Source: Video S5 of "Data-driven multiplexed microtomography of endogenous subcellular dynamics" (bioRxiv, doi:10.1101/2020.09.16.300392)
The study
The authors image living cells without dyes by holotomography, which measures the 3D refractive index (RI), and use neural networks trained on paired fluorescence data to infer where subcellular structures lie.

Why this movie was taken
It is one of two perturbation experiments. NIH3T3 mouse fibroblasts co-express Lyn-FRB and YFP-FKBP-RhoA(CA); rapamycin (0.5 µM) joins FKBP to FRB, a design meant to bring constitutively active RhoA to the plasma membrane. "+Rap" marks rapamycin treatment; it is absent at 0:00 and present in the last frame. The matching figure shows RI plus three inferred channels: actin, nuclei and plasma membranes. These signals are network predictions, not stains. The colour key is not given; blue is probably nuclei, green probably actin, and the white and cyan signals are uncertain. One 3D-rendered panel in a box; the figure's volume is 76.8 × 76.8 × 12.8 µm, but the movie may be cropped. No scale bar. The printed clock (hr:min) runs from 0:00 to 1:39; some frames are repeats.

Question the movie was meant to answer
Does the cell's shape or inferred actin, membrane or nuclear signal change after rapamycin is added, and if so, where and when?

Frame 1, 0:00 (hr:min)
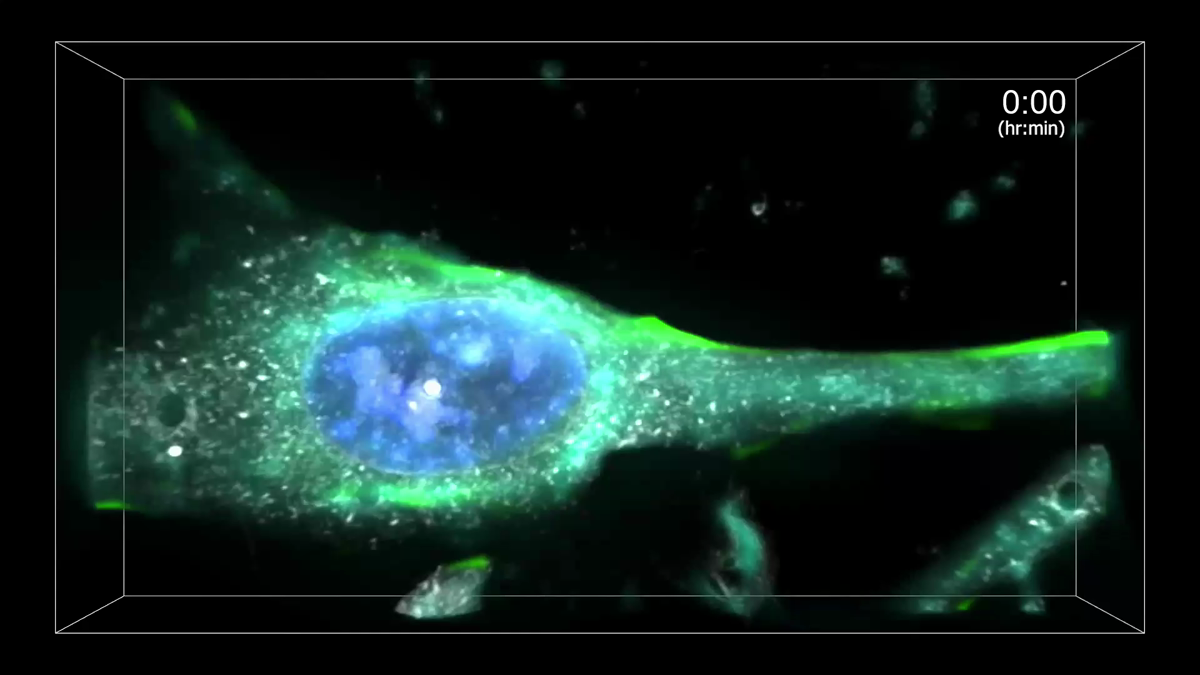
This is a mouse fibroblast before rapamycin, spread and elongated, with a broad region on one side of the nucleus and a long, narrow process on the other. In fibroblasts generally, such a shape reflects a balance: adhesions hold the cell to the substrate while actomyosin pulls against them. RhoA sets much of that pull: through ROCK it raises myosin II activity, and through formins such as mDia it promotes actin assembly.

The experiment will force this switch. Rapamycin should link the constitutively active RhoA to Lyn-FRB at the plasma membrane, next to its effectors, so contraction and stronger cortical actin are the expected result. Neither RhoA nor its recruitment is shown here, so only the consequences can be read.

At baseline, inferred actin concentrates in a continuous band along one flank and the smoothly concave edge of the process, with a shorter patch beside the nucleus. Such edges usually carry contractile bundles, so the cell is probably already under resting tension. Inferred plasma membrane signal fills the cell and is strongest around the nucleus, where the cell is thickest. The nucleus is a smooth oval with dense internal bodies, perhaps nucleoli or chromocentres. Refractile granules, probably vesicles or lipid droplets, crowd the surrounding cytoplasm. Both ends are cut off by the imaged volume, so the cell's full reach, and any shortening of the process at its far end, cannot be read.

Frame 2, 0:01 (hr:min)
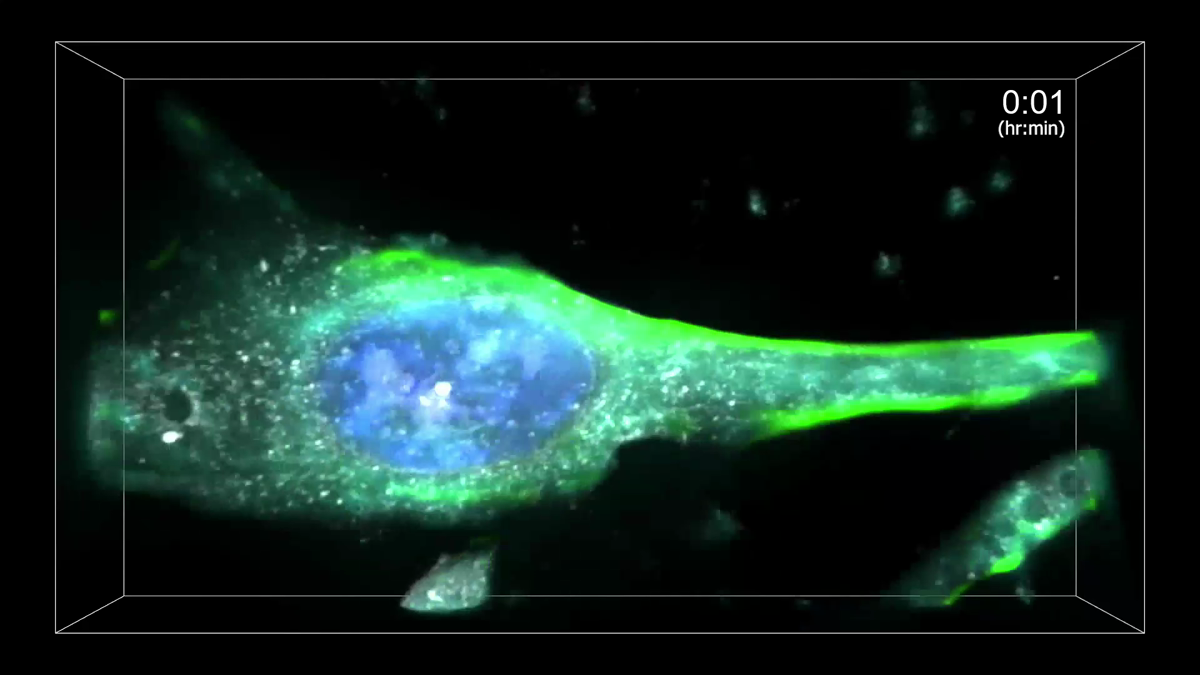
The fibroblast's inferred actin rises sharply along the narrow process within about a minute, while its outline barely changes. The band on the flank and concave edge has thickened, and the opposite edge, which had only faint traces, now carries its own strong band, so the process is bordered on both sides. Small patches at the edges of the broad region fade, and the neighbouring cell gains signal too. A thin, folded sheet that stood below the process almost disappears, having probably retracted, collapsed or left the volume.

If real, the rise would be actin bundling or filament assembly along edges already under tension, possibly with more RhoA-ROCK activity. It cannot yet be credited to rapamycin, because the +Rap mark is still absent. Fibroblast actin can remodel within minutes, but both cells gain at the same step, while inferred membrane signal around the nucleus weakens and fine detail in the broad region softens. A small change in focus could therefore have altered the prediction. The nucleus stays a smooth oval of unchanged length, with only a slight shift toward the process, so there is no clear sign of strong contraction.

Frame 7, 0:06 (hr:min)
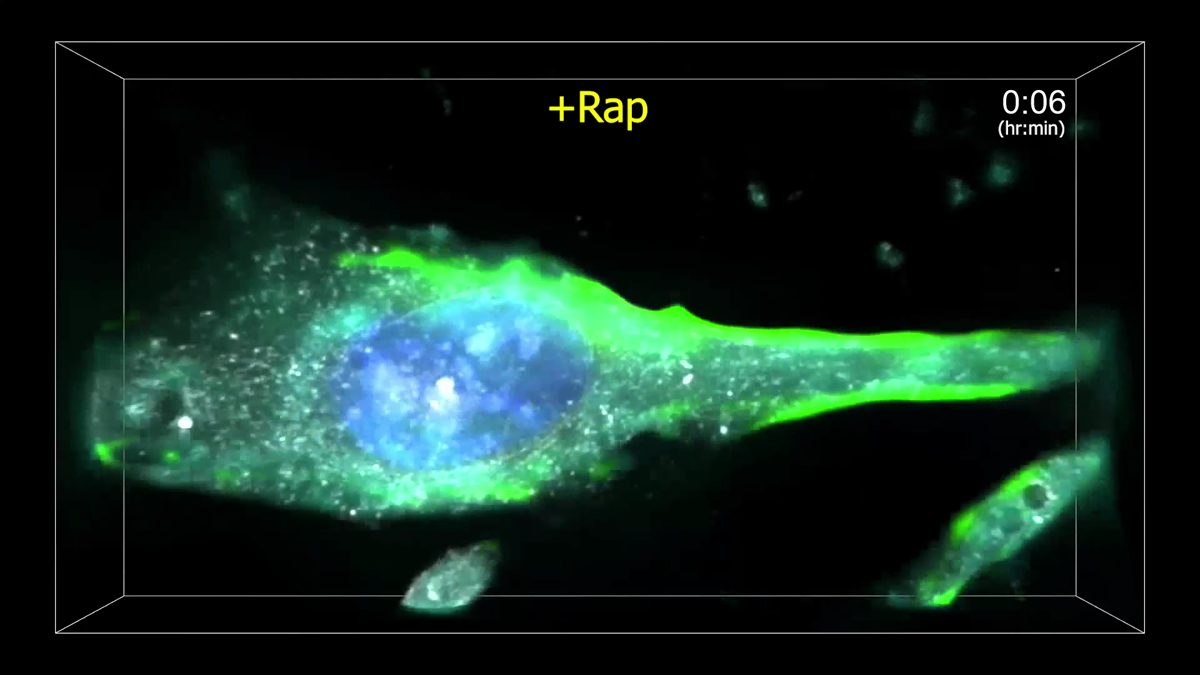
The fibroblast begins to change shape within minutes of the +Rap mark, which appears at 0:02. One image is held from 0:01 to 0:03, across the mark, so the sharp actin rise it shows cannot be placed before or after rapamycin. By 0:04 the taut concave edge where the process meets the body has become uneven, and by 0:06 it carries distinct small bulges. The notch on the opposite side has partly filled in, and the thin extension from the broad region has faded, probably by retracting or thinning.

Early RhoA-driven contraction fits this timing: in U2OS cells, bringing a Rho activator to the membrane raises Rho activity within seconds and cortical myosin over minutes (PMC7710677). Uneven cortical tension could buckle the edge or push out cytoplasm. Inferred actin is redistributed rather than simply raised: it fades at the process's far end, persists along both flanks nearer the body, and appears in small patches at the broad end. The nucleus is slightly shorter along its long axis, perhaps an early mechanical effect. The neighbour's actin also switches flanks. Because the timing of the actin rise is uncertain, the shape changes are better evidence, though ordinary fibroblast motility remains possible.

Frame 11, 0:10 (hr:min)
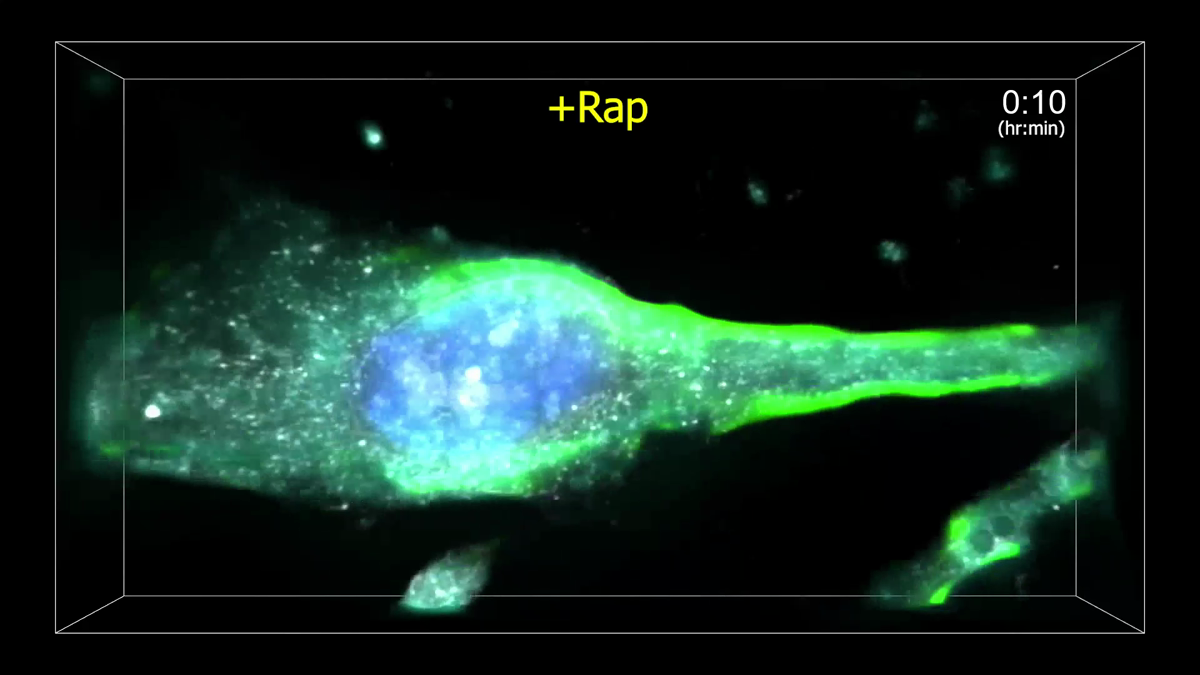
The fibroblast's body is drawing together around its nucleus while both ends stay extended, which fits a contracting cortex pulling against adhesions that still hold. By 0:08, and more clearly by 0:10, inferred actin has condensed into a smooth arc over one side of the nucleus and a growing band on the other. It meanwhile fades from the broad region, where the cytoplasm dims as if thinning. The small bulges seen at 0:06 have mostly smoothed into this arc, so they were not lasting blebs.

The nucleus and its dense bodies move together toward the process, and its outline becomes less regular, suggesting unequal forces on it. Membrane-recruited RhoA driving myosin through ROCK would probably produce this. As the body thickens, though, its refractive index signal could also raise the actin prediction. The neighbour narrows at its upper end and gathers actin around its rounded, vacuole-like bodies, so it may be responding too. The process has not clearly shortened.

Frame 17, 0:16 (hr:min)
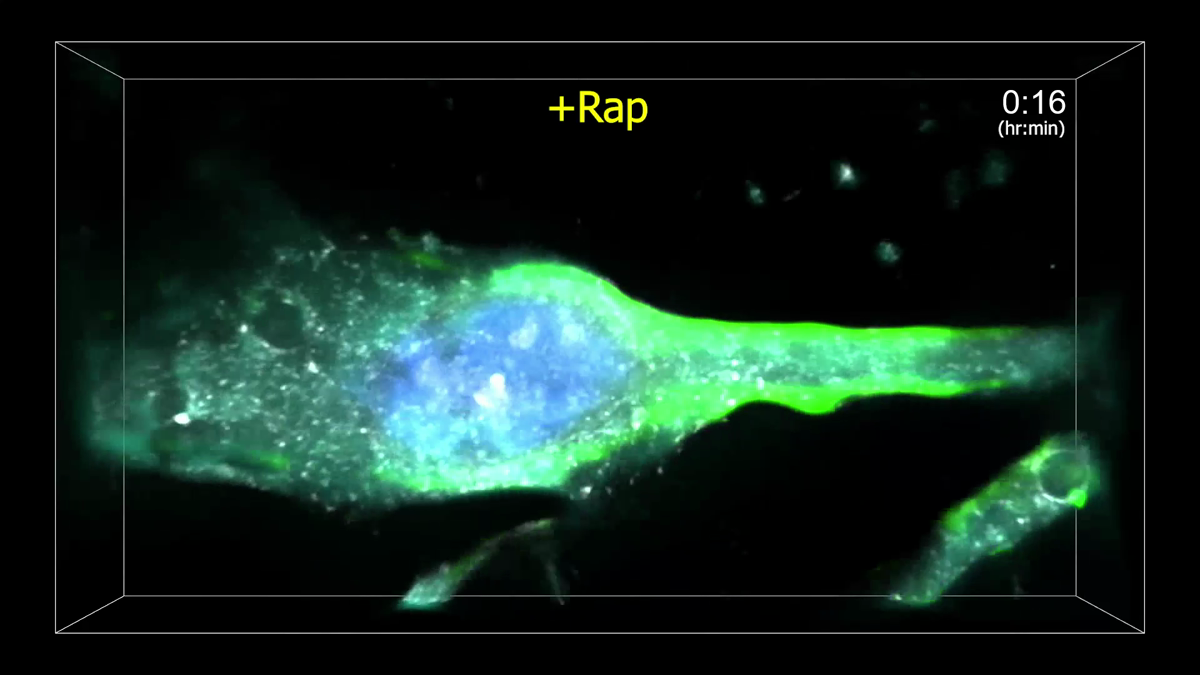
The fibroblast's contractile edge is probably consolidating where the process joins the body. Between 0:10 and 0:16, inferred actin thickens along both flanks there and links with the bands beside the nucleus, while it fades from the process's far end and the part of the arc nearest the broad region. The process stays extended, so tension may be building against adhesions that still hold. Sustained RhoA signalling through ROCK and formins could do this, but so could thickening cytoplasm that raises the prediction.

The nucleus moves further toward the process, continuing its earlier drift. The broad region puts out a very faint, thin sheet from about 0:12, near where the earlier extension faded, so not all of the margin is drawing in. Rounded, vacuole-like clearings appear within the region, perhaps swollen macropinosomes. By 0:16 one flank of the process is scalloped, suggesting uneven tension.

The neighbour becomes more rod-like, with a large rounded body at its upper end. Below the fibroblast, another cell extends a thin process that forks by 0:16, so contraction is not uniform across cells; whether that cell carries the constructs is unknown.

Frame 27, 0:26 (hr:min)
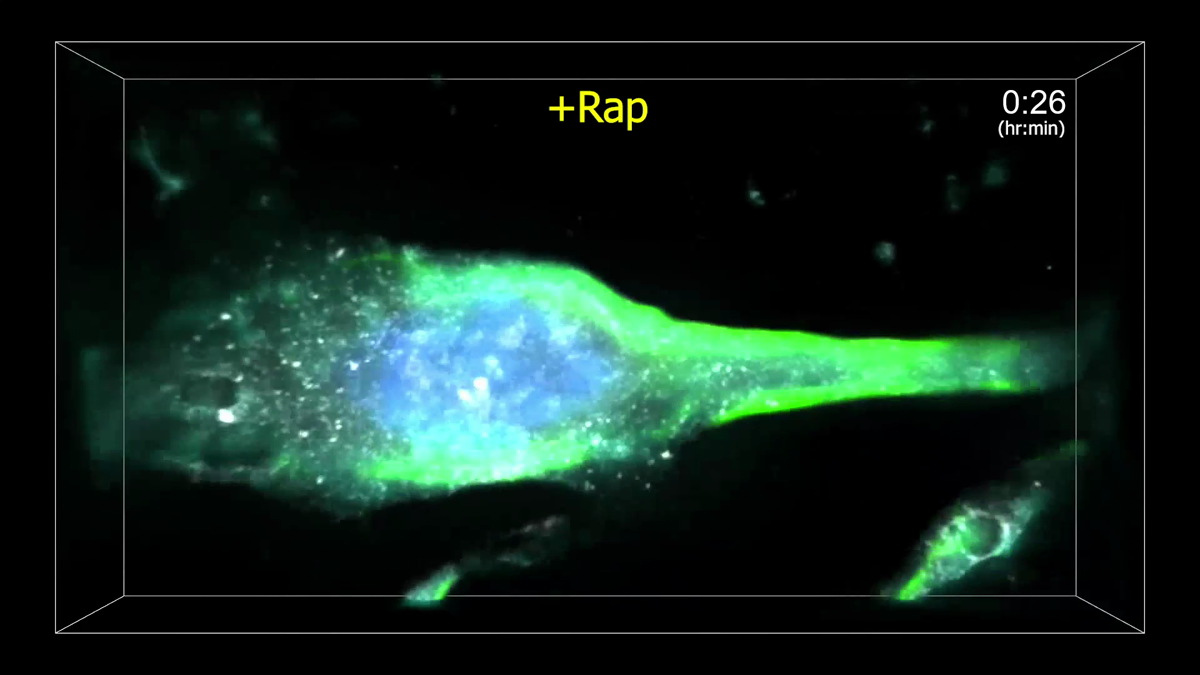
The fibroblast is pulling its process into a tauter, more tapered shape. Its scalloped flank starts to flatten by 0:18 and is smooth and nearly straight by 0:26, and its middle stretch narrows by roughly a sixth. This fits contractile bundles drawing the cortex tight, probably through sustained RhoA-ROCK activity; the far end lies beyond the volume, so whether it holds cannot be seen.

Inferred actin extends along one side of the nucleus toward the broad region. On the other, its link to the process recorded at 0:16 gives way to granular cytoplasm, so that join was not stable. The broad region keeps dimming, probably by thinning, yet by 0:26 thin, curled folds stand on the faint sheet at its end, probably the first ruffles of a new protrusion. The nucleus no longer advances toward the process and slips back slightly.

The neighbour changes more: its large rounded body moves away from its upper end, mostly after 0:21, leaving a thin tail, as in rear retraction. A side bulge, perhaps a bleb, appears by 0:18 and is gone by 0:26. The forked tip of the cell below turns into shifting loops and folds, also ruffle-like, before thinning. Without an untreated control, ordinary motility could contribute.

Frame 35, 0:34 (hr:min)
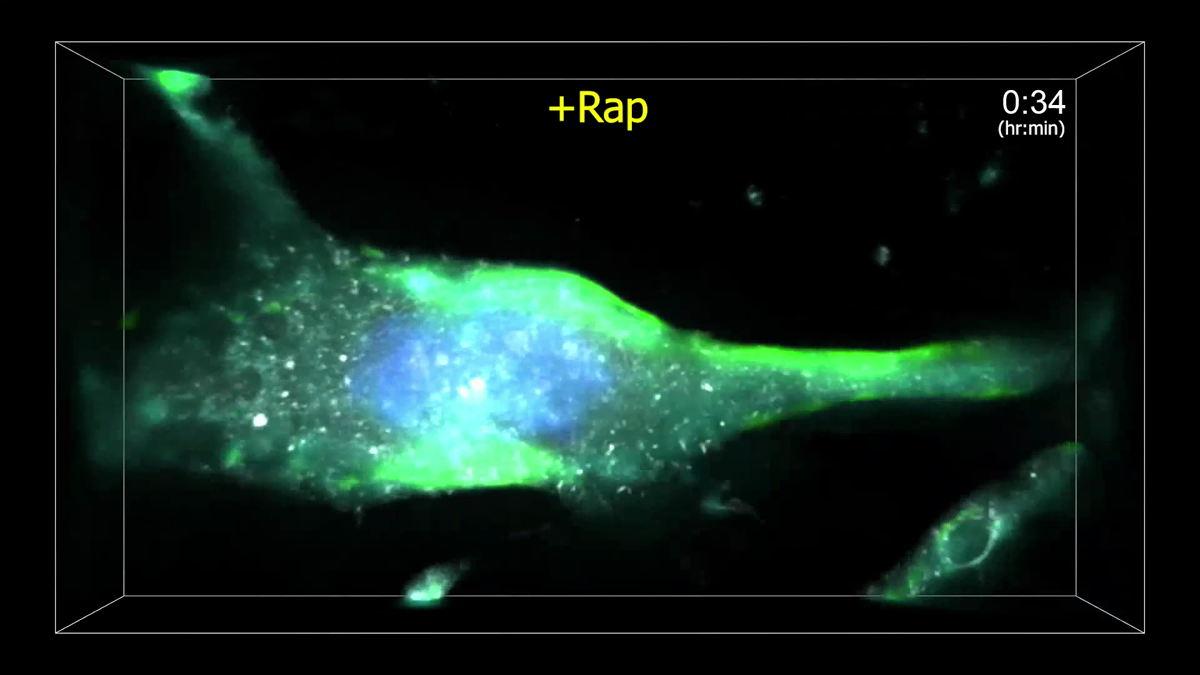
The fibroblast is probably spreading again at its broad end, so the response is no longer simple drawing-in. Thin folds there sweep outward on a growing sheet by 0:28, form a lobed, ruffled margin from 0:30 to 0:33, and by 0:34 give way to a smooth edge joining the body to a tip rich in inferred actin. Such edges usually form when actin-driven protrusion gains a distant adhesion and contraction pulls the margin taut. Rac often drives ruffling, though RhoA also acts at leading edges; a neighbouring cell could instead supply part of this sheet.

Inferred actin in the process falls mainly along its lower flank, abruptly between 0:33 and 0:34. Dim cytoplasm widens its base, suggesting local relaxation or spreading. The neighbour loses most of its actin signal at the same step, so part of the fall may be a prediction or focus effect. Bright inferred membrane signal now spreads over the middle of the nucleus from the band below, interrupting its outline; this is overlap in projection and does not show that the nucleus is indented.

The neighbour's rounded body shifts down and back before the cell elongates, weakening the earlier rear-retraction reading. The lower cell withdraws to a stub.

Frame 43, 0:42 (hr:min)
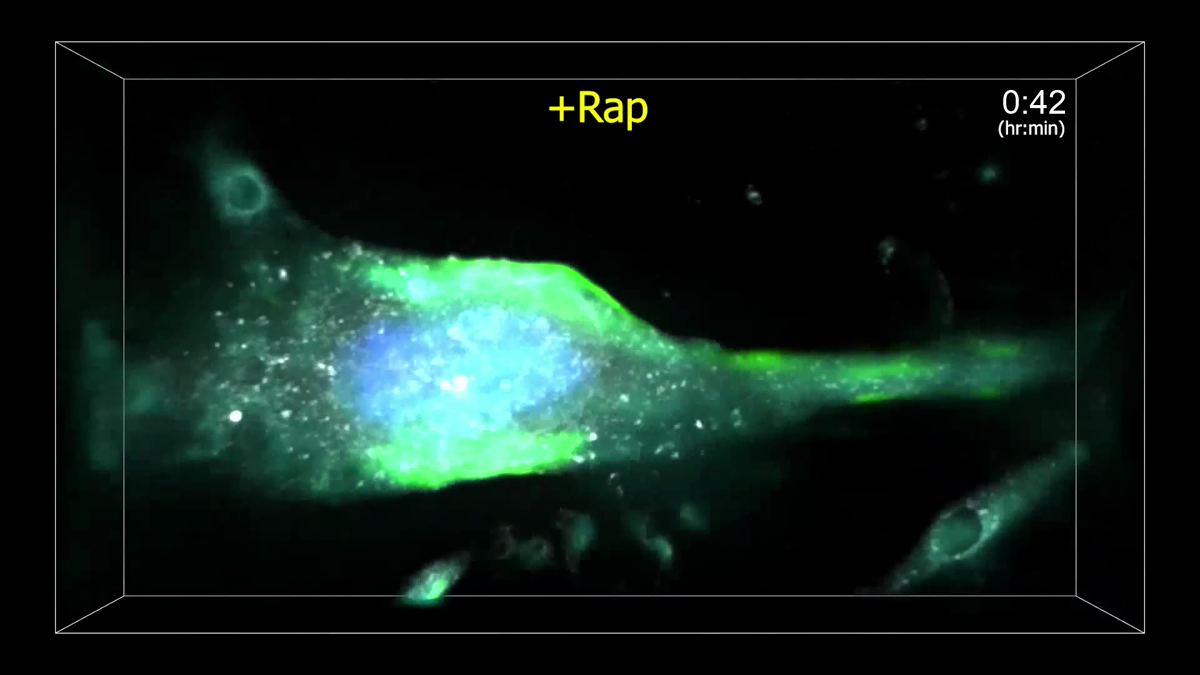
The fibroblast now concentrates its inferred actin beside the nucleus while its process loses most of its upper-flank band. That band is still strong at 0:37, breaks down by 0:38 and is faint at 0:41, with only patches back at 0:42. The refractive index of the process falls too, while the surrounding debris stays equally sharp, so the process has probably thinned and its local tension eased; a prediction effect could add to this. The bands beside the nucleus hold.

The sheet at the broad end converts ruffles into vacuoles. Membrane-rimmed, ring-like bodies appear within it at 0:36, where the margin had been ruffling, and travel toward the body as its actin-rich tip is lost by 0:41; one large ring remains at 0:42. This is the expected course of macropinocytosis, in which some ruffles close into fluid-filled macropinosomes that then move inward (PMC4179697). Similar folds and a ring-like vacuole appear briefly near the process's far end, and small folds come and go below the cell, so ruffling is not confined to one place.

The nucleus drifts slightly toward the broad end, reversing its early movement. The neighbour stays almost without inferred actin.

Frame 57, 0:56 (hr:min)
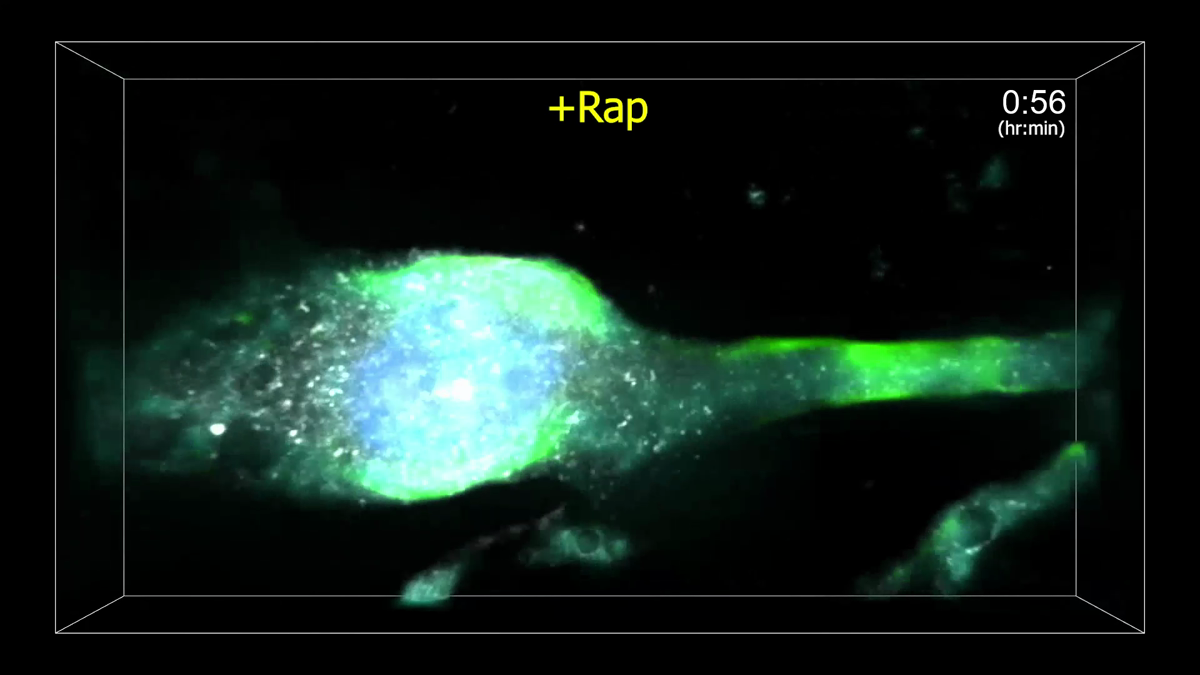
The fibroblast resumes drawing in, rounding its body around the nucleus. From about 0:49, the inferred actin bands stop running along the flanks and curve around both sides of the nucleus, the shoulder above the process steepens, and the broad region narrows to a taper. The nucleus, where its ends can still be traced, becomes about a fifth shorter than at the start, and rounder. Refractive index, which is measured rather than predicted, also rises around it. This fits cortical actomyosin tightening, probably under sustained RhoA-ROCK activity, and piling the body up in height, which could itself brighten the actin, membrane and nuclear predictions.

The large ring-like vacuole slides into the broad region by 0:49 as its sheet thins, continuing the inward travel expected of a macropinosome. The process regains inferred actin gradually, forming a nearly full-width segment by 0:54–0:56, so its earlier loss was reversible.

Below, the scattered folds give way to a vacuole-bearing body on a thin strand from the stub, with open loops at 0:50 that look like ruffles closing, so protrusion is likelier than drifting fragments. The neighbour regains only small actin patches.

